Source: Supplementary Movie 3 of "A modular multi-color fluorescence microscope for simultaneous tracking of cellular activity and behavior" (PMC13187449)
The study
The authors build a low-cost epifluorescence microscope from commercial parts. Motors move the whole microscope to follow a small animal while the dish stays still. They test it on several species, including Drosophila larvae.

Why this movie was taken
It is cited with the experiment in which single, unrestrained larvae (methods: second instar) on a 15 cm agarose plate with a drop of apple vinegar at one end are filmed at 1× magnification. Muscles (MEF2-Gal4, UAS-mGerry) express the calcium sensor GCaMP6m fused to mCherry. Cyan is GCaMP (brighter when calcium rises); red is mCherry, the reference for correcting motion artefacts. Both are false colours, overlaid in one panel. Because the microscope follows the animal, position in the frame is not position on the plate. Excitation light is restricted to a slit. The printed clock runs 00:00 to 01:00, apparently min:s; many frames are repeats. Scale bar 0.5 mm. Which end is the head is not labelled.

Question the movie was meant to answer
Can the body shape and muscle calcium signal of a freely moving larva be followed over time, and how do they change?

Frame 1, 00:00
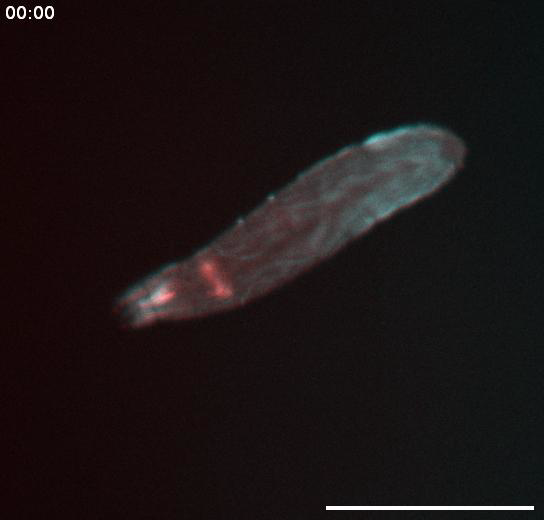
The larva crawls with a segmentally repeated body wall: about 30 muscle fibres per half-segment pull on a soft cuticle around a pressurised body cavity. From other work, motor neurons release glutamate, the fibres depolarise, and calcium entering from outside and from internal stores triggers shortening. Forward crawling is a wave of contraction from tail to head, while one-sided anterior contraction bends the animal during head sweeps and turns. Here muscle GCaMP should brighten with calcium, while mCherry controls for movement and tissue thickness, so a freely moving animal's posture and muscle activity can be compared.

The larva is now nearly straight and about 0.9 mm long. Its narrow end is probably the head, because the strong paired signal there fits muscles around the mouth hooks. The mCherry-rich crossbar behind it could be the brain lobes, since MEF2-Gal4 also labels some neurons, or foregut muscle. Fibres are faintly visible along the trunk, and GCaMP is relatively higher in the broad rear, most sharply along one flank. That could mean posterior segments are contracting, perhaps beginning a wave, but the background colour shifts in the same direction, so uneven illumination may contribute. One frame cannot show whether the larva is crawling or pausing.

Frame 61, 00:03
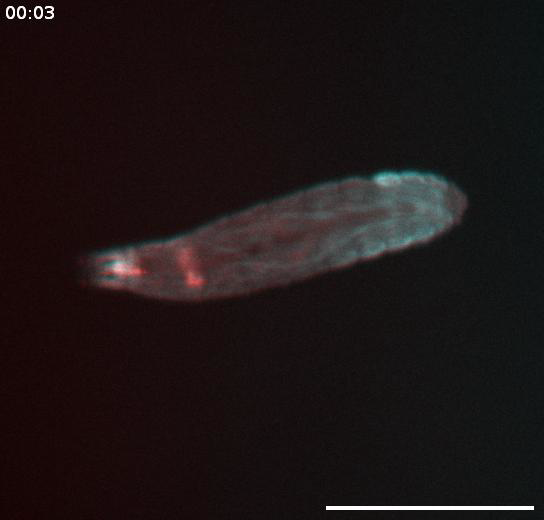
The larva is crawling forward, and each stride is one wave of muscle calcium running from tail to head. Muscle GCaMP rises first in the thick, rounded rear, then crosses mid-body as the rear slims, then reaches the front of the trunk about half a second after it left the rear. As the wave arrives in the anterior flanks and head, a narrow band at the tail tip lights again, and the rear then thickens for the next stride. Three such waves pass in 3 s, so roughly one stride per second, and the body stays near 0.9 mm because one end shortens as the other relaxes. The tail band therefore probably starts the next wave as the last one reaches the head.

This travelling order means uneven illumination alone cannot explain the posterior signal noted earlier, although bunched-up fibres may add brightness. The larva's axis also rotated about 15° over these strides, a gradual reorientation. The mCherry crossbar broadens into two lobes when anterior muscles are active, which modestly favours brain lobes.

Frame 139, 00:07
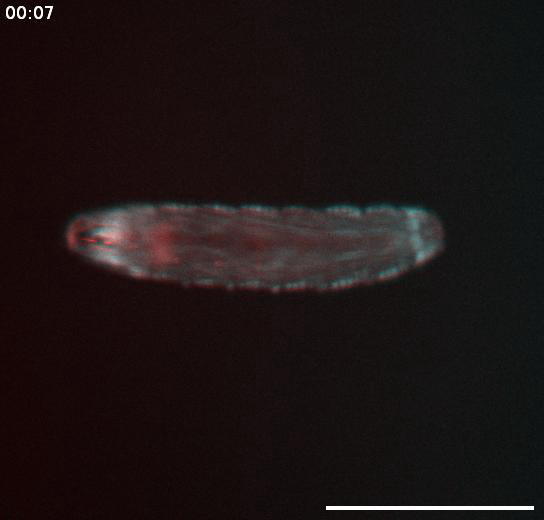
The larva keeps crawling while turning by a further 10-15°, and muscle calcium suggests how it steers. Four more waves of GCaMP run from the thick rear through mid-body to the anterior flanks, with no reversal, at one stride every 1.0-1.2 s.

Just after 00:06, as rear muscles begin the next contraction, the anterior body bends about 20° toward one flank. GCaMP is brightest along the inner side of that bend, and it differs between the two flanks more than mCherry does. By 00:07 the axis has swung that way, with anterior muscles and the tail band active together. Stronger contraction on one side probably shortened that flank and redirected the head during crawling, without a visible pause. Compressed fibres also look brighter, but that should raise mCherry equally. Whether vinegar guided the turn is unknown.

The mCherry crossbar is now a diffuse patch despite anterior activity, so its two-lobed look was weak evidence for brain lobes.

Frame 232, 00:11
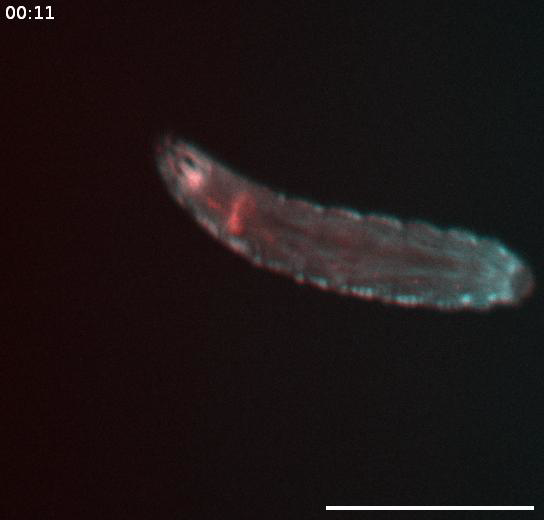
The larva weaves while crawling and then throws its front sharply to one side. Four tail-to-head waves of GCaMP cross mid-body in this interval, a little over one second apart. Just after 00:07 the front tilts about 18° as the rear contracts, and by 00:09 the trunk has swung about 17° the same way. Around 00:10 the front tilts back by a similar angle, and the trunk recovers only part of that turn.

The large bend begins at about 00:11, once a wave has reached the head and only the tail band is lit again: the blunt, blurred head swings until the front lies roughly 35° from the trunk. In other work, large head sweeps also start only after the previous wave has finished (PMC3156121). During this bend the inner flank is not clearly brighter than the outer one, which weakens the 00:07 note's idea that inner-flank brightness reveals steering. One-sided contraction remains likely, but its calcium may have faded or lie in muscles out of view. A response to odour cannot be shown.

When the front is stretched, a thin mCherry strand runs between the mouthparts and the now sharp crossbar. It may be foregut, but the oesophagus also passes between the brain lobes, so the crossbar's identity stays open.

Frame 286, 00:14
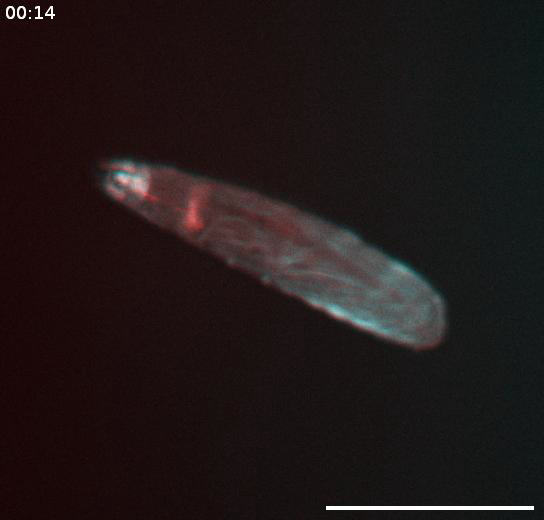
The larva straightens out of its bend as crawling waves carry muscle calcium from tail to head. GCaMP is strong in the thick rear at about 00:13, moves to mid-body as the rear slims, then reaches the anterior flanks, where a tail band is already lit; by 00:14 the rear is swollen and bright again. Each cycle here takes 1.1-1.2 s, slightly longer than in the first strides.

The sharp bend disappears within a stride, while the trunk axis rotates about 15° toward the side of the bend, so the larva turned only about half as far as its head had pointed. The outer flank stays brighter even after the body straightens, in mCherry as well as GCaMP, so this asymmetry probably reflects body roll or viewing angle, further weakening flank brightness as a readout of steering.

When anterior muscles are active, the mCherry crossbar blurs and its gap to the mouthparts shrinks; it sharpens as the front extends. Internal organs probably shift with each wave.

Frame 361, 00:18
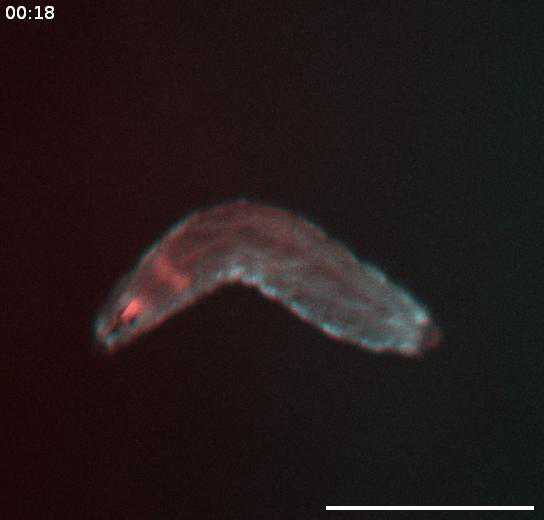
The larva interrupts its steady crawl with two head sweeps to opposite sides, and the second grows into a large turn. Around 00:16 the front bends roughly 35-50° to one flank as posterior muscles contract. One tail-to-head wave follows and nearly straightens the body, and calcium reaches the anterior flanks and head. Then, from late 00:17, the head swings to the other flank with only the tail band lit, and no further wave crosses mid-body through 00:18, although strides had been coming about every second. By 00:18 the bend is about 70° and has moved from the front quarter toward mid-body, so the anterior segments have moved onto the new heading while the trunk has yet to follow. In other work, larvae alternate between wave crawling and one-sided anterior contraction, and can drop a first sweep, run one wave, and accept the second sweep (PMC3156121).

GCaMP brightens at the inner crook of both bends, switching sides with the sweep, and differs between the flanks more than mCherry does. Body roll or crumpling of the inner wall explains this poorly, so the previous note was too dismissive of one-sided contraction.

Whether vinegar guided this choice cannot be judged from these frames.

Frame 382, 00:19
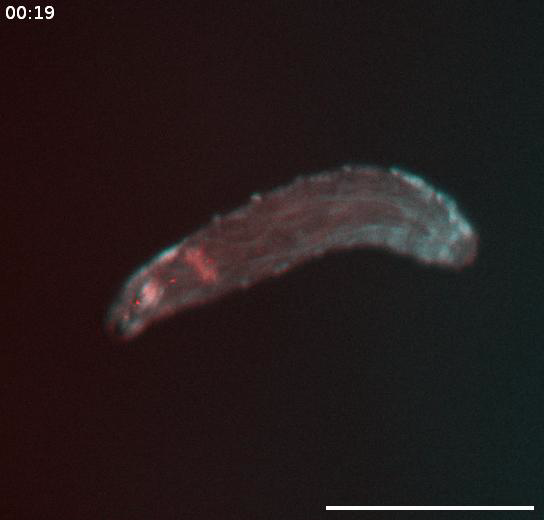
The larva completes most of its turn by crawling through it: one tail-to-head contraction wave carries trunk segments past the bend and onto the new heading. Muscle calcium is high in the rear at first, then strongest along the inner side of mid-body as the rear dims, then in the anterior flanks with a faint tail band. Within about a second the tail is bright and shortened again. Meanwhile the bend shifts from mid-body to the posterior third, leaving the front two-thirds nearly straight. This supports the previous idea that the trunk had yet to follow the head.

The tail blurs while the head stays fairly sharp, so it probably moves quickly, or lifts out of focus, as the next wave starts. In other work, the tail is pulled forward at this stage.

GCaMP in the rear is now brightest on the outer flank, opposite to the earlier inner crook. Those muscles may be straightening the rear, or simply be better exposed by body roll.

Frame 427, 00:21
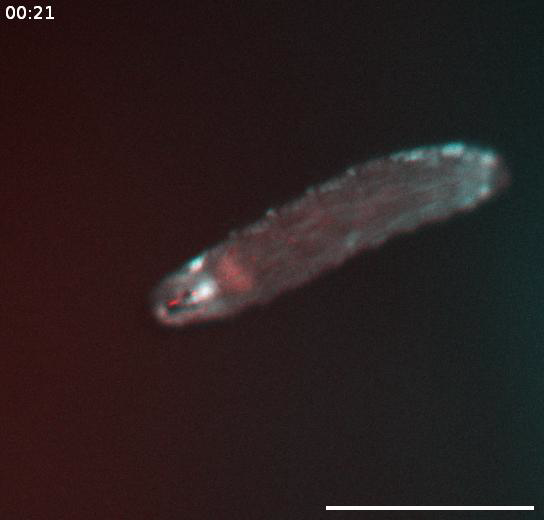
The larva completes its turn with two more tail-to-head waves in about 2 s, each carrying rear segments onto a heading the front has already set. GCaMP passes from the rear to the anterior flanks and head, with the tail band relighting, then repeats. The front's direction hardly changes while the posterior bend flattens into a faint curve.

The head shows its own phase of the stride. The bright mouthpart muscles stay near the tip while the anterior flanks are active, then sit back against the mCherry crossbar as the head becomes blunt and the tail relights. Head muscles probably retract the mouthparts at the end of each wave, before the front extends again; in other work, the mouth hooks grip and release the substrate each stride. mCherry rises there too, so crowding adds to the signal.

The same flank stays brighter in front and rear even as the body straightens, which favours body roll or uneven lighting over the previous note's suggestion of muscles straightening the rear.

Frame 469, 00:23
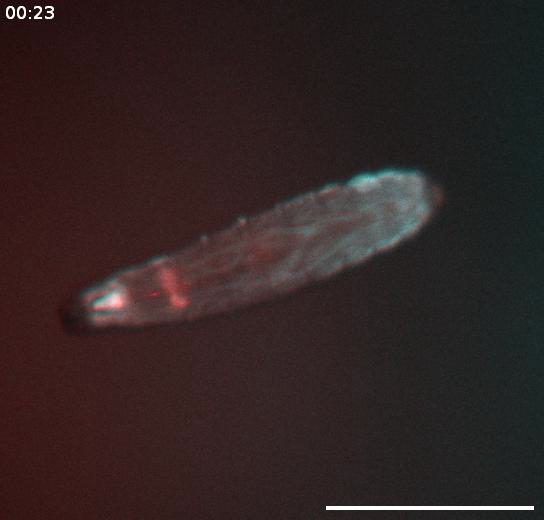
The larva has gone back to nearly straight, regular crawling, with about two strides in 2 s. Muscle calcium shifts from the shortened rear to the anterior flanks as the tail band relights, then the rear brightens and shortens again, and this repeats. The trunk axis changes by only a few degrees and the remaining curve flattens, so left and right muscles are probably recruited almost equally.

The head already extends while posterior GCaMP is high: it narrows, its mouthparts move toward the tip and their gap to the sharp crossbar widens. Posterior contraction probably pushes body fluid forward and stretches the relaxed front. This refines the previous note: head retraction overlaps the start of posterior contraction, but extension begins before that contraction ends.

The crossbar looks two-lobed in both anterior-active phases, once with an mCherry strand reaching its middle. That fits an oesophagus passing between brain lobes, but a folding foregut remains possible. The same rear flank stays brighter during straight crawling, further favouring body roll or lighting over steering.

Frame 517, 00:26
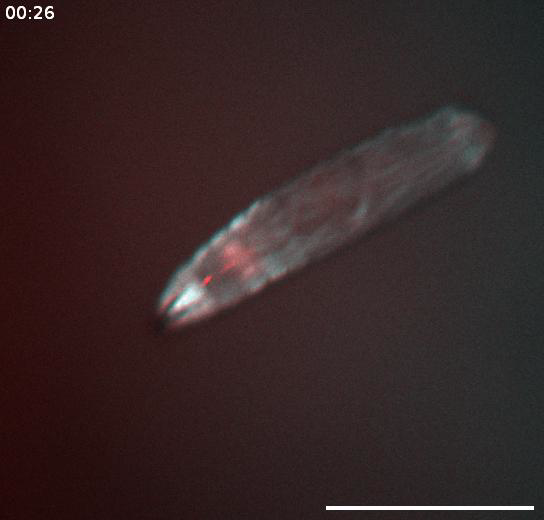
The larva steers by about 10° without interrupting its crawl, as three tail-to-head contraction waves pass in roughly 3 s. GCaMP moves from the thick rear to mid-body, then the head turns blunt and its mouthparts sit back toward the crossbar as the tail band relights; the next two waves follow the same order. As rear muscles contract to start the second wave, the front bends about 20-25°, and it holds that direction while the wave crosses mid-body; after the third the body is nearly straight on the new heading. The front again probably sets direction and later waves bring the trunk into line, as in the large turn but on a smaller scale. Just behind the head, GCaMP is slightly higher on the inner flank as the bend forms, which mCherry does not match; once the wave arrives the outer anterior flank is brighter. Calcium is therefore only a weak guide to which side steered.

Early on, the mCherry strand passes between two crossbar lobes and continues along the trunk midline, strengthening the case for an oesophagus between brain lobes, though not proving it. The lobes also separate clearly while the rear is active, so the earlier link to anterior contraction was too narrow.

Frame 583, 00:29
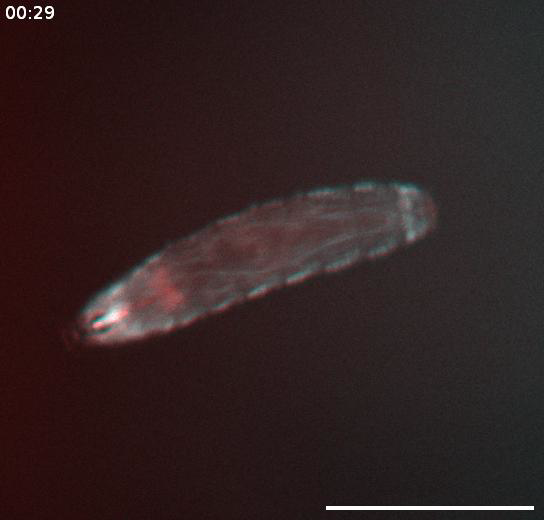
The larva turns back by 10-15°, undoing most of the previous correction without interrupting its crawl, again by aiming the front first. As posterior muscles become active just after 00:26, the front bends roughly 25° toward the opposite side from the last turn; calcium then moves to mid-body, and by the next posterior activation the trunk is following. GCaMP on the inner side of this bend exceeds what mCherry shows, as expected if that flank is contracting harder. Two more waves follow at about one per second, with only a slight head swing back. At 00:29 the anterior muscles and a sharp tail band are active together, while segmentally repeated bright patches line both flanks of a mostly dim trunk. They may be body-wall muscles seen edge-on, or the lateral transverse muscles, which in other work contract together in all segments between waves (PMC10409504).

Twice, the head blurs while the active rear stays sharp, then refocuses as the wave advances. The head is probably thrust forward or lifted early in the stride and set down again later.

The brighter rear flank switches sides around 00:27, in mCherry as well as GCaMP, and stays there even when the head swings back. This favours body roll over fixed uneven lighting, which earlier notes left possible.

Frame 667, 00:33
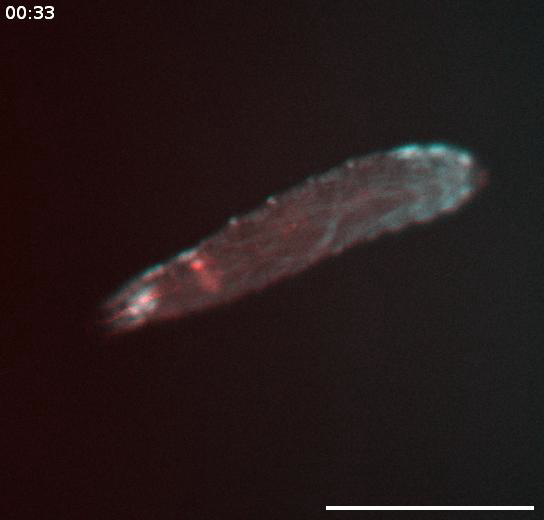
The larva sweeps its head to one side and then the other, steering first off course and then back, so its net heading changes only slightly. Its crawl does not falter: four tail-to-head waves of GCaMP cross mid-body about one second apart. As posterior muscles shorten at about 00:31, the extended front angles roughly 10-15° to one side and the trunk axis shifts a little that way. At the next rear contraction the front has swung about 15° to the opposite side. It stays slightly bent through the following two waves, each passing from rear to mid-body to anterior flanks as the tail band relights, until by 00:33 the trunk is straight along the second direction, with the rear bright and the head extended. Both small sweeps thus fit inside ordinary strides, unlike the large sweeps at 00:17, which interrupted them.

Mid-body GCaMP is stronger on the bend's inner flank, yet that flank was also brighter when the larva was nearly straight at 00:30, so it does not identify the steering muscles here.

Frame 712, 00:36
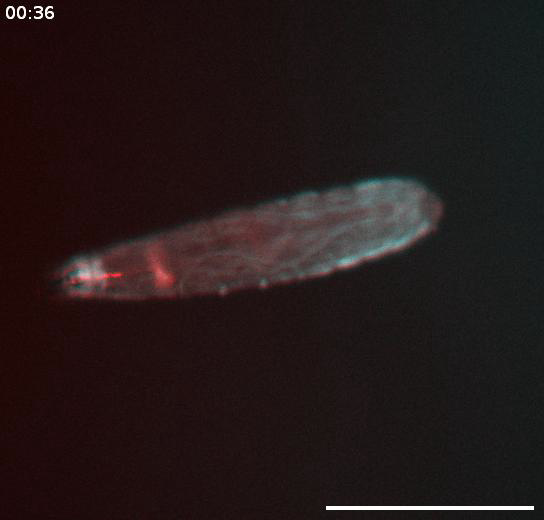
The larva completes another small turn, again by aiming its front first and letting tail-to-head waves bring the trunk into line. Two waves pass, each showing muscle GCaMP in the rear, then mid-body, then the anterior flanks as the tail band relights.

The first wave leaves the body nearly straight. As soon as it has reached the head and rear muscles activate again, just before 00:35, the extended front bends about 25° and holds that direction while calcium moves through mid-body. The bend then disappears, leaving the body axis about 10° from its 00:33 direction. During the bend the inner anterior flank is brighter in GCaMP than its mCherry explains, which favours harder contraction on that side, although this flank was already somewhat brighter beforehand. By 00:36 the brighter rear flank has switched sides, in mCherry as well as GCaMP, so body roll is the likely cause.

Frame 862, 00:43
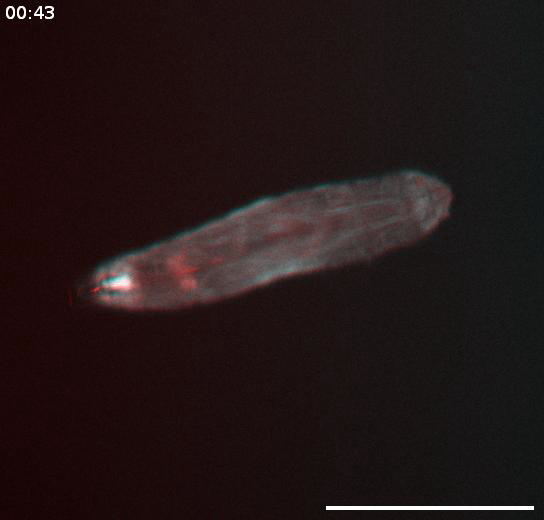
The larva keeps crawling without a break and weaves from side to side. Muscle GCaMP runs from rear to mid-body to anterior flanks, relighting the tail band each time, in about seven successive waves 1.0-1.1 s apart, so neither slowing nor reversal occurs.

The heading drifts a few degrees at first. At 00:39, as the rear contracts, the front tilts about 20° to one side, and over the next two waves the trunk swings about 10° that way. At 00:41 the front bends about 20° to the other side, again with rear muscles active, and keeps that direction through the next stride; by 00:43 the trunk has come back by about 14° and is nearly straight on the new heading. Each swing thus starts at the front and is completed by later waves. In other work, such small head casts during a run steer larvae gradually in odour gradients (PMC3923145); no gradient is shown here.

A small patch on the rear's outer flank is very bright in the later bends, when the rear contracts, then gone. It may be one segment's muscles contracting strongly, but its mCherry is equally high, so bunched or edge-on fibres probably explain most of it.

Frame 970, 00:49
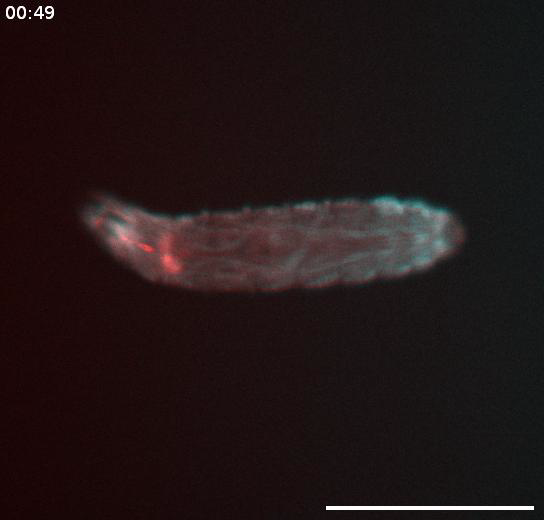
The larva goes on crawling, steers onto a slightly different heading, then swings its front sharply to the same side. Five tail-to-head waves cross mid-body 0.9-1.1 s apart, each relighting the tail band as it reaches the anterior flanks, so there is no hold before the final sweep.

At 00:44, as rear muscles start to contract, the front tilts about 20-25°, and over the next strides the trunk axis rotates about 10° that way while the body straightens. At 00:48 the front tilts again in the same direction. By 00:49, with a wave just arrived in the head and the rear contracting anew, it is bent about 30-40° and GCaMP is high in the rear. This again fits a front aimed early in the stride, before the trunk follows. The blurred head probably means fast movement or lifting.

A very bright rear-flank patch returns at 00:47-00:48 with the trunk nearly straight and now lies on the inner side of the bend. It therefore tracks rear contraction and crowded fibres better than steering.

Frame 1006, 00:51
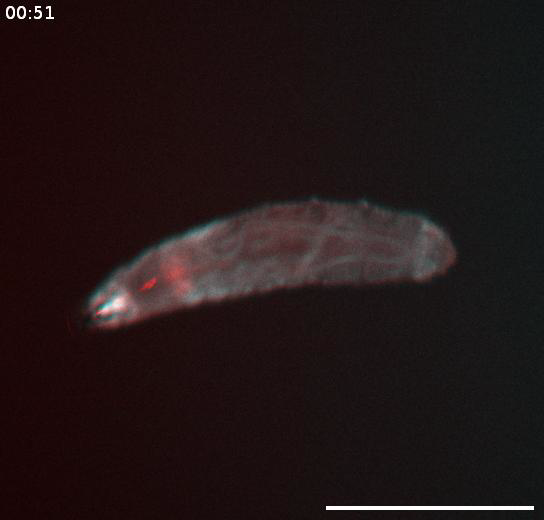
The larva abandons the head sweep begun at 00:49 and turns the other way. That bend nearly straightens as a contraction wave carries muscle GCaMP from rear to mid-body to anterior flanks, relighting the tail band. Once the wave has reached the blunt head, the front swings about 60° to the opposite flank, blurred by speed or lifting. The trunk had turned only about 5° toward the first side, so aiming the front does not commit the larva to a heading.

The rear contracts while the bend eases to about 40°, and this wave crosses mid-body about 1.2 s after the previous one, slightly late. It reaches the front by 00:51, spreading the sharp bend into a gentle curve, and the trunk is probably beginning to follow. In other work on temperature responses, a sweep, a single wave and a second, accepted sweep form one reorientation (PMC3156121); vinegar's role here is unknown.

During the second sweep GCaMP behind the head is higher on the inner flank than mCherry explains, which supports one-sided contraction there. The brighter rear flank is also the inner one in both sweeps, but mCherry is equally uneven there, so roll or crumpled fibres probably account for it.

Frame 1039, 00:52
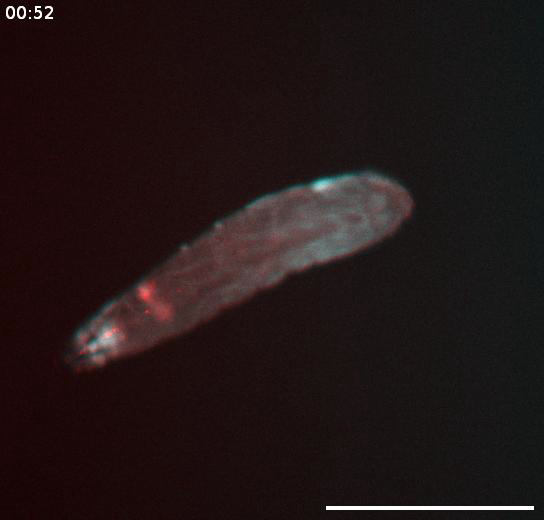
The larva follows through on the turn: continuing waves of contraction carry the trunk onto the heading its front had already taken. Muscle GCaMP reaches the anterior flanks and head as the tail band relights, then fills the rear; next it is in the front of the trunk, and the same order repeats at roughly 1 s per stride. The front's direction changes little while the trunk axis rotates about 15° and the curve nearly disappears, confirming the previous note's guess that the trunk was starting to follow.

A bright patch on the rear's outer flank appears during each rear contraction. mCherry is brighter there too, so edge-on fibres or body roll explain it better than muscles straightening the body.

A small mCherry spot sits between mouthparts and crossbar in both front-of-trunk phases, and is absent when the rear contracts. Foregut or pharyngeal tissue is probably shifting through focus each stride, although autofluorescent food is possible.

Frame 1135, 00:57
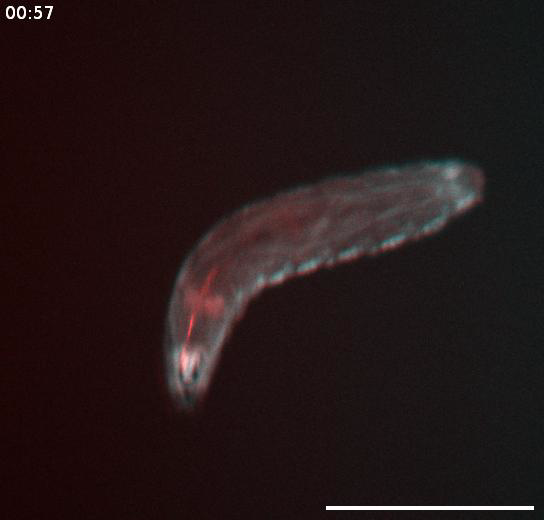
The larva first steers slightly to one side, then stops crawling for a moment and throws its front sharply the other way. Five tail-to-head waves pass at about one per second. At 00:53, as the rear begins to contract, the front bends about 20-25°; the front then swings to and fro by smaller angles, and by 00:56 the trunk has rotated less than 10° toward that first side and is nearly straight. Just after a wave reaches the head, the blunt head swings within a few tenths of a second to the opposite flank. By 00:57 the front is bent about 60°, with only a tail band lit, no new wave in the trunk, and the trunk not yet following. Whether this becomes a turn is open.

In this bend, segmental GCaMP patches line the inner flank even where the trunk is straight, and GCaMP differs between the flanks of the front trunk more than mCherry does. Local crumpling and body roll cannot easily explain that, so muscles on the inner side are probably contracting harder.

A short mCherry streak recurs on the midline, and by the final bend a strand links the mouthparts to the crossbar and continues behind it. The earlier spot was probably part of this foregut strand, not food.

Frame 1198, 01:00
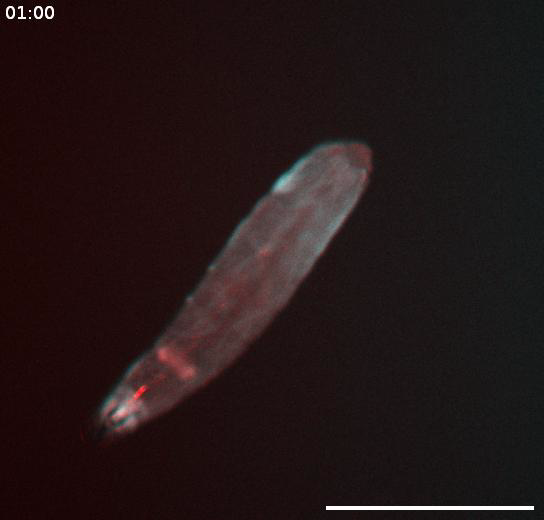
The larva follows through on its sharp bend, so the question left open at 00:57 is answered: this was a turn. Over about 3 s, GCaMP alternates between the rear and the anterior flanks with the tail band relit, roughly one stride per second. The bend meanwhile shifts into the posterior third and disappears by 00:59, as expected if contraction waves carry trunk segments past it. The trunk rotates only about 30-35°, because the front swings partway back and then tilts 10-15° the other way during the last two rear contractions.

The same rear flank brightens on the outside of the large bend and then on the inside of the slight opposite one, so it again tracks rear contraction, not steering. The mCherry strand breaks into spots in line before, at and behind the crossbar, further supporting foregut passing between brain lobes.

Posture and the contraction cycle can thus be followed in a freely moving larva, but the steering muscles remain unidentified and any vinegar guidance untested.

